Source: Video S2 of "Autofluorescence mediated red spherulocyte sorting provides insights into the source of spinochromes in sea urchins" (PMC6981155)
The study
The authors draw coelomic fluid from adult green sea urchins (Strongylocentrotus droebachiensis), enrich the spherule cells (red and colourless) by centrifugation and straining, and examine the red spherule cells, immune cells containing spherical red pigmented granules, by fluorescence microscopy, cell sorting and chemical analysis.

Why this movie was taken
To follow the light given off by one live red spherule cell under repeated illumination. No dye or fluorescent label is described; any signal is taken as the cell's own. Two channels are overlaid: green (excitation 477/30 nm, emission 527/44 nm) and orange (excitation 543.5/25 nm, emission 593/36 nm), the latter apparently shown as red. Images are widefield, deconvolved, with a 60x oil objective, about 2.6 s apart; the printed clock runs from 0 to 582 s. Single panel; scale bar 5 µm.

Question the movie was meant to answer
How, if at all, do the brightness and distribution of each colour, and the appearance of the cell, change over time during continuous imaging?

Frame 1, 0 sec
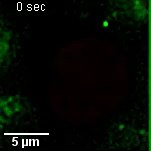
A red spherule cell is an immune cell of the sea urchin's coelomic fluid, packed with spherules that store polyhydroxylated naphthoquinone pigments, chiefly echinochrome A. In other work, these cells gather at wounds and infections and release their pigment, which is antimicrobial, probably partly because it binds iron and reacts with oxygen to form peroxide. The pigment absorbs visible light strongly, and in its native state may emit little, with its excited-state energy lost as heat or masked by dense packing. Repeated excitation therefore tests whether the unlabelled contents stay optically stable or are altered by light, and whether the cell tolerates the dose.

At the start, the cell is nearly dark. Its rounded body, roughly 8–9 µm across, shows only a trace of 593 nm emission, slightly uneven and somewhat stronger in patches near the periphery, perhaps where spherules lie. Individual spherules and a nucleus cannot be resolved. Almost no 527 nm emission comes from within it; that signal lies outside, in granular patches and a compact spot of about half a micrometre, probably neighbouring cells or debris, although deconvolution may exaggerate weak background. The outline looks rounded and continuous, with no sign of pigment release, but such faint signal cannot establish membrane integrity.

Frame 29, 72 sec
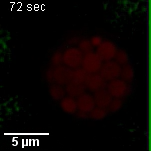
The spherules are becoming more fluorescent under repeated excitation. Their 593 nm emission rises steadily from near darkness; by about 10 s it already outlines closely packed spheres, which by 72 s measure about 1.5–2 µm across, separated by darker cytoplasm. The rise is uneven, so spherules probably differ in content, chemical state or depth of focus. Pigment synthesis would hardly act this fast; more likely, light oxidises naphthoquinones into more emissive products, or packing and self-absorption relax. A pH shift inside the spherules is also possible. The 527 nm signal outside the cell weakens over the same period, consistent with photobleaching, so a general increase in illumination is an unlikely cause.

No 527 nm emission appears in the spherules, and their sharp boundaries give no sign of leakage or degranulation. The packed spherules turn clockwise, but unequally: between 31 and 72 s those along the lower edge travel roughly 40° around the cell centre, those on the right about 25° and those at the top less, while a small spherule emerges at the top. A cell rolling about a tilted axis would explain both, although circulating cytoplasm is possible, and active motility cannot be told from passive rolling.

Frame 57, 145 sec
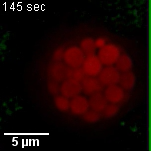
The spherules keep converting to a more fluorescent state: 593 nm emission climbs without plateau, to very roughly double or more. This fits light-driven accumulation of an emissive naphthoquinone product, though loss of quenching or a pH change remains possible. The rates differ: large spherules in the upper cell have overtaken one near the lower edge that was among the brightest, perhaps through differences in pigment load, chemistry or focal depth. All still lack visible 527 nm emission.

The spherule membranes probably remain intact, since boundaries stay sharp and the gaps dark. A faint 593 nm haze now surrounds the cell; out-of-focus light from the brighter spherules is likelier than pigment leakage, but a little leakage cannot be excluded.

The spherules largely keep their neighbours while turning clockwise by about 5–10°. This favours slow rotation of the whole cell, or its packed contents, over independent cytoplasmic streaming, and does not establish active motility.

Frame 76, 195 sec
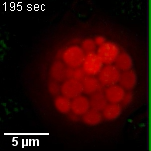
The spherules are entering a second phase of optical change. By about 179 s the two brightest upper spherules, next to each other, begin to emit at 527 nm as well, as fine speckles that are denser by 195 s, with only sparse specks in a few others. Their 593 nm emission is still climbing, so the new emission adds to the first rather than replacing it. Further photo-oxidation of naphthoquinones may be yielding a shorter-wavelength product, though the tail of one broad emission crossing the detection threshold could look the same. The speckles are probably weak signal grained by noise and deconvolution rather than structures within the spherules.

The spherules stay discrete, with no visible bursting or discharge, so any chemical change seems confined within them. The clockwise turning has nearly stopped. Spherules along the lower edge look fuller and another emerges at the right margin, suggesting slight tilting, flattening or focal drift rather than new granules.

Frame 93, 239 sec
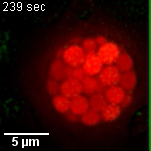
The photochemical change is spreading from spherule to spherule: 527 nm emission, dense at first in only two upper spherules, now speckles several more, notably one at the right centre, one at the lower right and the large upper-left one. It builds gradually after about 210 s, while 593 nm emission keeps climbing throughout the cell. The order does not simply follow 593 nm brightness. The lower-right spherule is visibly speckled although the brighter upper-left one is no more so, which weakens the idea of a single broad emission crossing threshold and favours at least two emissive products, or differing local chemistry. Without separate channels, this remains tentative.

Fine 527 nm specks also appear outside the cell and the 593 nm haze strengthens. Noise and out-of-focus light probably explain both, though slight pigment leakage is possible. Spherules stay round and separate, without visible discharge. The lower and left ones edge clockwise and slightly outward, suggesting slow residual turning with minor flattening or focal drift.

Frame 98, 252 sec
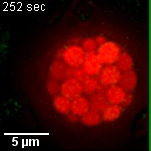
The spherules continue the same slow photochemical conversion, with the 527 nm emission quickening only at the very end. Their 593 nm emission rises slightly across the cell, and the 527 nm emission becomes more widespread, now including the lower-left spherules. Averaged over the cell, it creeps up by only about a tenth until 249 s, then gains about a third in the last 2.6 s, well beyond the earlier frame-to-frame changes; a single frame cannot show whether this lasts. The brightest upper spherules may be near the display ceiling, which could hide further 593 nm increase and make them seem to level off.

The 527 nm specks change position from frame to frame while their spherules stay put, supporting weak photon signal grained by noise rather than fixed particles inside them. Specks in the gaps between spherules at the end are therefore poor evidence of pigment leakage. The right-central and lower-right spherules remain more speckled than the upper-left one despite its stronger 593 nm emission, so spherule chemistry still probably differs.

Spherules keep their neighbours, size and round outlines, and sustained turning is not evident. The cell shows no discharge or collapse, although this does not prove that it is unharmed.

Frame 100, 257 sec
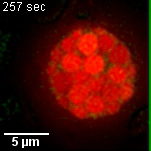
The cell lurches and its contents rearrange, a break from the slow photochemistry so far. Within a single frame step the 527 nm emission of the whole cell roughly triples, appearing along the cell edge and between spherules, while many spherule boundaries blur and the outline becomes smoother. By 257 s several spherules are distinct again. The cell as a whole has shifted by about 0.8 µm toward its upper side while features outside it stay put, and the bright upper-right spherule has moved over 2 µm toward the top. The bright upper trio remain neighbours at altered angles and spacings, so a sudden roll or tilt could account for part of the rearrangement, with local reshuffling for the rest.

Rolling alone would hardly triple the 527 nm emission. Light-driven oxidants have probably damaged membranes, letting pigment or its products leak into the cytoplasm; calcium entry, cortical contraction or a lost attachment could drive the movement. In nematode gut granules, blue light can trigger a green flash that spreads around the granule, and escape of a pH-sensitive emitter from an acidic lumen is one proposed cause (PMC12610399); the same could apply here. Motion between channel exposures could displace the two signals, but the gap emission persists around well-resolved spherules.

The cell keeps roughly its diameter, without obvious bulk discharge; plasma-membrane integrity remains unknown.

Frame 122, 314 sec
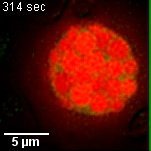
After the lurch, the cell settles into a new, slowly changing arrangement while its spherules keep brightening. The initially dim spherules, especially along the upper right, gain most 593 nm emission and narrow the gap with the brightest. This fits slower spherules reaching the same photochemical state, although the display ceiling may exaggerate convergence. Several spherules look slightly larger and crowd together, their central boundaries fading; swelling from membrane damage is possible, but overlap or saturation could mimic it, and fusion is not established.

Between 275 and 278 s, in one frame step, a spherule at the lower edge disappears, leaving a spherule-free crescent with 527 nm emission. In the same step the 527 nm emission averaged over the cell rises by about a quarter and stays at that higher level until about 314 s. Rupture of the spherule into the cytoplasm would explain both; a focal shift could hide the spherule but explains the lasting rise less well. Gaps between spherules also retain this emission with relatively little 593 nm signal, so oxidised flavins or other altered cytoplasmic molecules rival leaked pigment as its source. The cell keeps its diameter, without obvious bulk discharge.

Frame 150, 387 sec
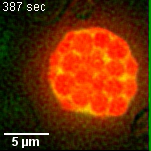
The cytoplasm is now becoming the strongest 527 nm emitter in the cell. Soon after 314 s, the gaps between spherules, the crescent along the lower edge and the cell rim brighten into a connected network around the spherules, and the 527 nm emission averaged over the cell rises by more than half by about 330 s, while the medium outside is still dark. This gain therefore belongs to the cell.

Between 338 and 348 s the 527 nm background also surges across the whole field, strongest to the left of the cell, then falls by about two thirds by 377 s. A surge that decays fits a pulse of fluorescent material from a neighbouring cell that has burst, because this cell is still intact; in the study's population movie the medium also brightens field-wide and fades while red spherule cells are breaking up. A deconvolution change cannot be excluded.

From about 351 s the gaps also gain 593 nm emission. This shifts the balance back toward leaked pigment or its oxidation products, though photo-oxidised cytoplasmic molecules could emit in both bands. The spherules look near the display ceiling, hiding any further rise or loss. Most keep their neighbours, while the lower-right one looks larger, through swelling or a focal shift. The cell shows no visible discharge.

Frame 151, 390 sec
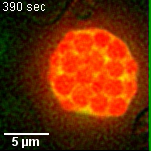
The cell's spherules remain separate compartments within the 527 nm-emitting cytoplasm. Over these 2.6 s, several in the upper and central cell become easier to tell apart as the gaps between them look wider and more continuous. The right-edge spherule also stands out more clearly, with the cell margin dipping just above it. This re-emergence favours overlap or blur over fusion as the cause of the faded central boundaries.

Slight rearrangement of the spherules could open the gaps, but a small focal shift is at least as likely, because dark curved features outside the cell change at the same time. The stronger gap contrast is therefore not evidence of a sudden pulse of leakage or photochemistry. Spherules near the display ceiling still hide any change in their 593 nm emission.

Most spherules keep their neighbours, and the cell keeps its diameter without visible discharge.

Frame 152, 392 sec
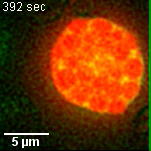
The cell makes a second abrupt movement, this time deforming as a whole. Within one frame step its upper margin advances about 1 µm and its right margin about 0.7 µm while the lower-left edge draws in, and its profile widens from roughly 9.7 to 10.5 µm. The dark curved features at upper left and lower right stay nearly in place, so stage drift cannot explain this. Spherules now bulge against the upper and right margins, whereas central ones lose their outlines amid patchy 527 nm emission.

Sudden cortical contraction or failure, probably driven by photodamage and perhaps calcium entry, could push the contents toward a weaker side. Swelling or flattening could widen the profile, but one focal plane cannot show volume. The centre may have lost spherule membranes and mixed pigment with cytoplasm; displacement out of focus or motion blur is equally possible. The surrounding 593 nm haze does not surge, so bulk discharge is not evident.

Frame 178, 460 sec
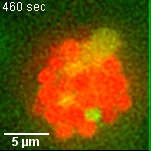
The cell bursts: its plasma membrane and cortex no longer hold it together. From 392 to 452 s it rounds up at roughly 10 µm across, while 527 nm-emitting gaps widen into spherule-free pools, first near the centre, then at the right by about 431 s and the left by 444 s, pushing spherules aside. This fits water entry and cytoskeletal failure, with spherule lysis perhaps feeding the pools. A compact 527 nm-emitting patch also condenses at the lower edge by about 439 s.

At 455 s the 527 nm emission surges, more than sixfold across the medium and to the display ceiling in the upper pool, although the 593 nm outline is still smooth. By 457 s the cell is distorted, its upper pool bulging to the upper right and spherules spilling past the lower edge; by 460 s the outline and most of the cytoplasmic emission are gone. The medium's glow halves by 457 s and fades further, as expected of released material diluting, which makes display rescaling a less likely cause. A breach outside the focal plane, or a rupture caught between the two exposures, could put the surge before the visible collapse.

About twenty discrete spherules remain clustered and bright at 593 nm, so many outlast the cell boundary, and wholesale spherule lysis at 392 s is unlikely. The dim globe about 3 µm wide at the upper right is the remainder of the bulging pool. The compact body survives near the lower edge, now emitting mainly at 527 nm.

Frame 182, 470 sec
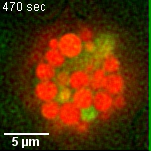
The burst cell is now losing its soluble contents, while its spherules persist as intact, independent bodies. Within about 2.6 s, the 527 nm-emitting material between them fades sharply and spherule outlines emerge; over the next 8 s it thins further to a faint mesh. Free small molecules should escape a cell this size within about a second, so the slower phase probably reflects material bound to proteins or held in a cytoskeletal remnant. Such a remnant, or adhesion to the glass, could also explain why the spherules stay clustered in a curved row instead of scattering.

The 527 nm background falls field-wide too, consistent with dilution of released material, though rescaling remains possible. The upper globe dims and loses its edge, making a sealed bleb less likely. The uppermost spherule widens from about 2.1 to 2.4 µm, perhaps by osmotic swelling, but lowermost spherules fade as small upper ones appear, so settling or tilting through focus contributes. The mainly 527 nm-emitting body persists, arguing against a passing pool of cytoplasm.

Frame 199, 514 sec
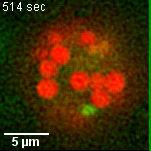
The freed spherules are now failing one after another, each as its own all-or-none event. The central lower one, the large uppermost one, two along the lower edge and the upper-right one vanish in turn, each within about 2.6–5 s, leaving about half the original cluster. Neighbours barely move and stay sharp, so rupture fits better than tilting or focal drift. In a brightfield movie from the same study, freed spherules lose their dark pigment as their emission goes out, which supports this.

All five gain 527 nm emission before they are lost, more than their neighbours do; in the central lower and uppermost ones it builds over two frames. Their membranes probably become leaky first, letting seawater raise internal pH, loosen packed pigment or hasten oxidation, before osmotic lysis. Where the gain lasts one frame, it may simply catch the rupture between the two exposures. The surviving left spherule stays about 2.2 µm wide, so long visible swelling is not required.

A 527 nm haze rises among the spherules around several of these failures, as at 475–478 and 496 s, and the whole field brightens from about 496 to 504 s before fading. Released products probably contribute, though neighbouring cells or background changes could too; the 593 nm emission leaves no comparable cloud. The mainly 527 nm-emitting body shrinks without bursting, so it may not be a spherule.

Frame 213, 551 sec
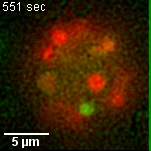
The freed spherules continue to rupture one by one, and the leak-then-loss sequence is now much clearer. Six gain 527 nm emission before loss: two at the upper left (both lost by 533 s), the central one (by 535 s), the right one (by 540 s), the lower-right one (by 546 s) and the lower-left one. Most are lost as bright bodies within about 2.6–5 s of the gain, while others nearby remain bright. The small upper spherule fades without a detected warning by about 527 s, so that stage may be brief or absent.

The lower-left spherule fails more slowly, over about 5 s, leaving a dim, similarly sized ghost by 551 s with its 593 nm emission strongly reduced. This suggests that soluble pigment escapes from a slower-dispersing protein matrix or membrane remnant, though defocus could contribute.

The 527 nm haze among the spherules comes in short pulses, at 522, 538 and 543 s, most of which drop sharply by the next frame, and these tend to fall just before a spherule is lost. Released products therefore probably feed it, although background flicker affects its strength.

One large bright spherule and several smaller or dimmer bodies remain; those sharpening at the upper left and lower right probably move into focus. The mainly 527 nm-emitting body still persists.

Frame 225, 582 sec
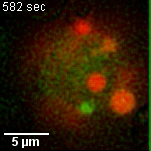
The last spherules continue to fail individually. The lower-left ghost disperses by 556 s, so any residual matrix was short-lived. The upper-left spherule widens, looks richer in 527 nm emission at 569 s and vanishes by 572 s; the haze brightens in the same frame, so this warning is less certain than in earlier cases.

The lower-right spherule is probably nearing the same fate. It expands from roughly 1.4 µm to 2.6 µm, mainly after 569 s, while gaining 527 nm emission, but has not burst by the end. The central spherule stays about 2 µm across and sharp, excluding a general focal shift. Rising into focus may explain much of the early widening, while water entry through a leaky membrane best fits the late swelling with its spectral change. The top spherule, which appears gradually, more likely moved into focus.

Brief 527 nm hazes at 561 and 569 s fill a rounded area within the remnant and drop by the next frame. The second comes just before the upper-left spherule is lost and the first shortly before a small body beside it disappears, so both may be releases that transiently fill or stain the residue. The cell ends as a faint residue holding a few spherules; the mainly 527 nm-emitting body remains unexplained.

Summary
A red spherule cell stores naphthoquinone pigments, chiefly echinochrome A, in membrane-bound spherules. Here they begin nearly dark. Under repeated excitation their 593 nm emission climbs, outlining discrete spherules from about 10 s; photo-oxidation, lost quenching or a pH change could explain it. From about 179 s, 527 nm emission joins it, first in two spherules, then in more by 239 s. Between 252 and 257 s the cell lurches, its contents rearrange and its 527 nm emission roughly triples, now also between spherules, strengthening into a cytoplasmic network by 387 s. Leaked pigment products or altered cytoplasmic molecules are both possible sources. The cell deforms suddenly at 392 s and rounds up with spherule-free pools by 449 s. At 455 s the 527 nm emission surges across the field, and by 460 s the cell has burst, probably through membrane and cytoskeletal damage. Soluble contents fade by 470 s, but many spherules outlast the cell boundary. They then vanish individually, most after gaining 527 nm emission. At 582 s a few remain in faint residue, one of them swollen.

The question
The movie answers the descriptive question clearly for this one cell. Emission at 593 nm rises from near darkness within the spherules (0 to 239 s). Emission at 527 nm comes later, first in some spherules (179 to 239 s), then mainly between them (257 to 387 s), and peaks as the cell bursts (455 s). The cell lurches, deforms and bursts (254, 392 and 455 to 460 s), and most spherules are lost by 582 s.

It answers rates and causes only partly. The display ceiling, background changes and merged channels limit quantification, and focal shifts obscure some losses. In the study's other movies, some red spherule cells under the same imaging stay dim far longer, so cells differ in their response. Without a less-illuminated control, light remains the likely cause, not a proven one.

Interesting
1. Nearly all tracked freed spherules gain 527 nm emission just before vanishing, haze pulses tend to come just before losses, and the lower-right one also widens. Leakiness, a pH rise and osmotic lysis could follow in sequence. Confidence is moderate, because some gains last a single frame and could be the rupture itself caught between exposures. Test isolated spherules with a pH probe, a membrane-impermeant dye, simultaneous two-band recording and altered osmolarity.

2. Many spherules outlast the cell boundary, some by about two minutes, and fail individually. Their membranes may resist damage or osmotic stress better, which could let a burst cell deliver pigment in stages. Survival is fairly certain; the function is speculative. Rupture cells osmotically with minimal light, then compare spherule lifetimes and released pigment.

3. A compact 527 nm-emitting body condenses at the cell's lower edge by about 439 s, before the burst, and persists to 582 s, shrinking without bursting. It may be an altered spherule, another organelle or condensed cytoplasm. Its persistence is clear, its identity unknown. Use spectral imaging with membrane and DNA dyes, then correlative electron microscopy.

